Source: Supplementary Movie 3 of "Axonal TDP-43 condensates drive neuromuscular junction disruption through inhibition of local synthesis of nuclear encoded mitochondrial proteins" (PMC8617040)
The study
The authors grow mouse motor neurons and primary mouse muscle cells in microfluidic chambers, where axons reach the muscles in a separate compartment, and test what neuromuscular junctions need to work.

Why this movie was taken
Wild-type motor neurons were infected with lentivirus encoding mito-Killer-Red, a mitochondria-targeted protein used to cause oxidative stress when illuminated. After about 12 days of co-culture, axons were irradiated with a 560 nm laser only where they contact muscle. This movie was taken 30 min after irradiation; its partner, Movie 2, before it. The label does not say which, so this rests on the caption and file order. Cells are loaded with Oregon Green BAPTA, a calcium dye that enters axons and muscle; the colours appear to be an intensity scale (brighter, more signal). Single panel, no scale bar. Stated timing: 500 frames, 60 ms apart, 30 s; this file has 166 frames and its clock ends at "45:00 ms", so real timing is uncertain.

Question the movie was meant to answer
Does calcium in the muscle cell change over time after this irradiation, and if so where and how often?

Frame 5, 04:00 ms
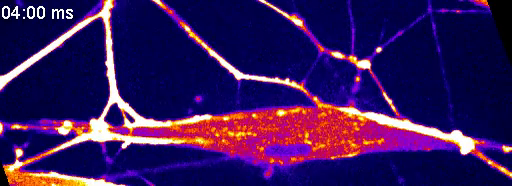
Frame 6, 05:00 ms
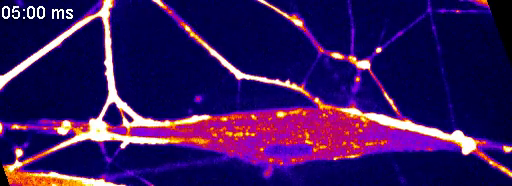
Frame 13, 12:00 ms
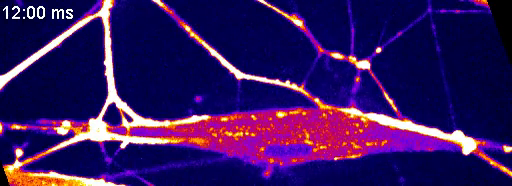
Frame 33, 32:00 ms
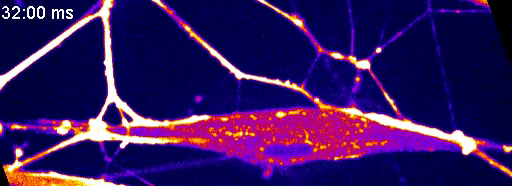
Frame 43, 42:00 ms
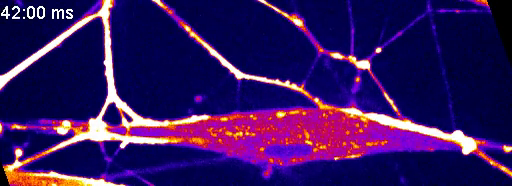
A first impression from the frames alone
Calcium events become rare while each one stays cell-wide, contractile and quickly cleared. Frames: four transients at frames 5, 44, 103 and 112, each rising in one step, mostly cleared in the next, and each with shortening. The partner movie had at least 33 in the same number of frames. Established knowledge: peroxide lowers acetylcholine release from mouse motor terminals (PMC4594498). Inference: lowering the rate of events while sparing most of each response looks more like failed triggering than damaged release or uptake in the muscle. Reduced muscle excitability would look similar.

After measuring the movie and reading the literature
Irradiated muscle falls quiet while its neighbour keeps firing
In one muscle cell filmed before and after its nerve contacts were oxidatively damaged with light, calcium pulses fell from 33 to 4, while one other cell at the edge of the picture, which had often pulsed in the same frame, kept nearly its old pace (42 and 37 pulses).

The tests that would settle the cause, acetylcholine on the muscle and separate stimulation of the axon, cannot be done on a movie. What follows is one target cell and one neighbour.

A muscle cell twitches when its nerve ending releases enough acetylcholine to fire it. If release fails, twitches become rare but should stay large. The first reader saw this, and the pixels agree: four target events, at frames 5, 44, 103 and 112, against 33 in the same cell before irradiation. All four spread over 57-82% of the cell and pull the attached axon. They average 17% smaller than events before, and 31% smaller than isolated ones. The file seems to keep every third frame, so fast clearance is not really measured.

Most of this is printed already. Fig. 6c plots sparse, tall spikes after treatment, and Fig. 6d shows the rate near a third, with no fall in a light-only control.

Unreported is a second cell at lower left, which by eye lies just below the bleach box. It flashes 42 times before and 37 after. Before, 25 of 33 target events fell in the same frame as one of its flashes, where chance gives about 8; after, 1 of 4, where chance gives about 1. At 32 neighbour-only flashes the target's average change was nil. The preserved neighbour argues against dye, focus or a culture-wide loss of activity. A local disconnection of the target is the simplest reading, because in similar cultures nerve-muscle synchrony depended on neuronal firing while uninnervated muscle twitched alone (PMC4359927).

Several results hold this back. The loss of synchrony rests on four events (p about 0.05), and with one frame of tolerance 3 of 4 match, as chance predicts. Coupling before was incomplete: 17 of 42 neighbour flashes had no target event in the same frame. Axon signals are mixed: two segments follow the neighbour, but others, including the bundle leading to it, do not, and background correlates too. Continued firing in the target's own axons is therefore unproven.

So the first reader's 'failed triggering' is plausible but only partly supported. Reduced muscle excitability from diffusing oxidants remains open, since the light-only control does not test it; so does a changed link between the two cells. The surviving events may be the muscle's own twitches. The cited peroxide work concerns spontaneous release, with a 32% drop, and is indirect (PMC4594498).

The next step is cheap: look for unirradiated neighbours in the authors' other 12-13 recordings, then irradiate one contact on a shared axon and test nerve and muscle separately.

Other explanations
1. Lower excitability of the target muscle, by light or by oxidants from the axon: 25%. For: the box covers the muscle; events are 17-31% smaller; bright granules are more obvious after. Against: tdTomato light control near 105% (Fig. 6d), which answers light but not diffusing oxidants; 4/4 survivors contract. Not excluded.

2. The two cells were coupled directly, or the target has its own rhythm, and this changed within 30 min: 15%. For: muscle in such cultures twitches without nerve (PMC4359927); the axon evidence is mixed. Against simple mechanical pull: target contractions at frames 5, 44 and 112 leave the neighbour at 0.00-0.016.

3. Less motor neuron firing reaching the target because its own axon, not shared with the neighbour, is quiet: 4%. Against a culture-wide fall: the neighbour's rate. The low figure assumes the pre-treatment synchrony reflects shared nerve input, which is inferred.

4. Bleaching, focus, display scale or export: 1%. Against: the neighbour flashes throughout the same file, and the target baseline is steady.

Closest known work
NEAREST: PMC8617040 (source, opened). Same: rate drop, large sparse events, presynaptic-mitochondria reading. Left as new: one in-field neighbour that keeps its rate, and the drop in same-frame coincidence.

PMC4359927 (opened in passages): axon and innervated-myotube calcium events are synchronous and are abolished by TTX on the neuronal side; non-innervated myotubes twitch uncorrelated. Same culture type; differs in silencing the neurons rather than one contact.

PMC4594498 (opened): 300 uM H2O2 cuts miniature endplate potential frequency by 32%, amplitude unchanged, mouse diaphragm. Same direction; differs in spontaneous quanta and bath oxidant, so indirect support.

PMC4954975 (opened in passages): photosensitiser damage to mitochondrial complex II in worms; not a neuromuscular transmission test.

PMC4026683 (abstract only): oxidative stress at ALS motor terminals. PMC3804158 (not available): cited for optical inhibition of synaptic release; title seen only in a reference list.

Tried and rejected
Summed RGB brightness: sign inverted by the colour table; replaced.
Rundown within Movie 2: thirds 12, 12, 9, too flat to explain the drop.
Saturated or moving axon regions as calcium readouts: motion dominated; whole-axon sums with motion regression gave mixed results, and other bundles no rise.
Mechanical crosstalk as the source of synchrony: not supported by Movie 3 contractions, though Movie 2 target-only events carry small positive neighbour values (up to 0.063), so slight inflation there is possible.
Synchrony with +/-1 frame: 28/33 before (chance 23.9, p=0.04; p=0.10 at threshold 0.07) and 3/4 after (chance 2.6): uninformative.
Small target response to the neighbour in Movie 3: event average null but whole-trace r=0.12, shift p=0.08; a very small response is not excluded. The event average easily detects the four full events.
Matching Fig. 6c to Movie 3: failed.
Movies 4-5 as replicates: different treatment, regions covered by arrowheads.

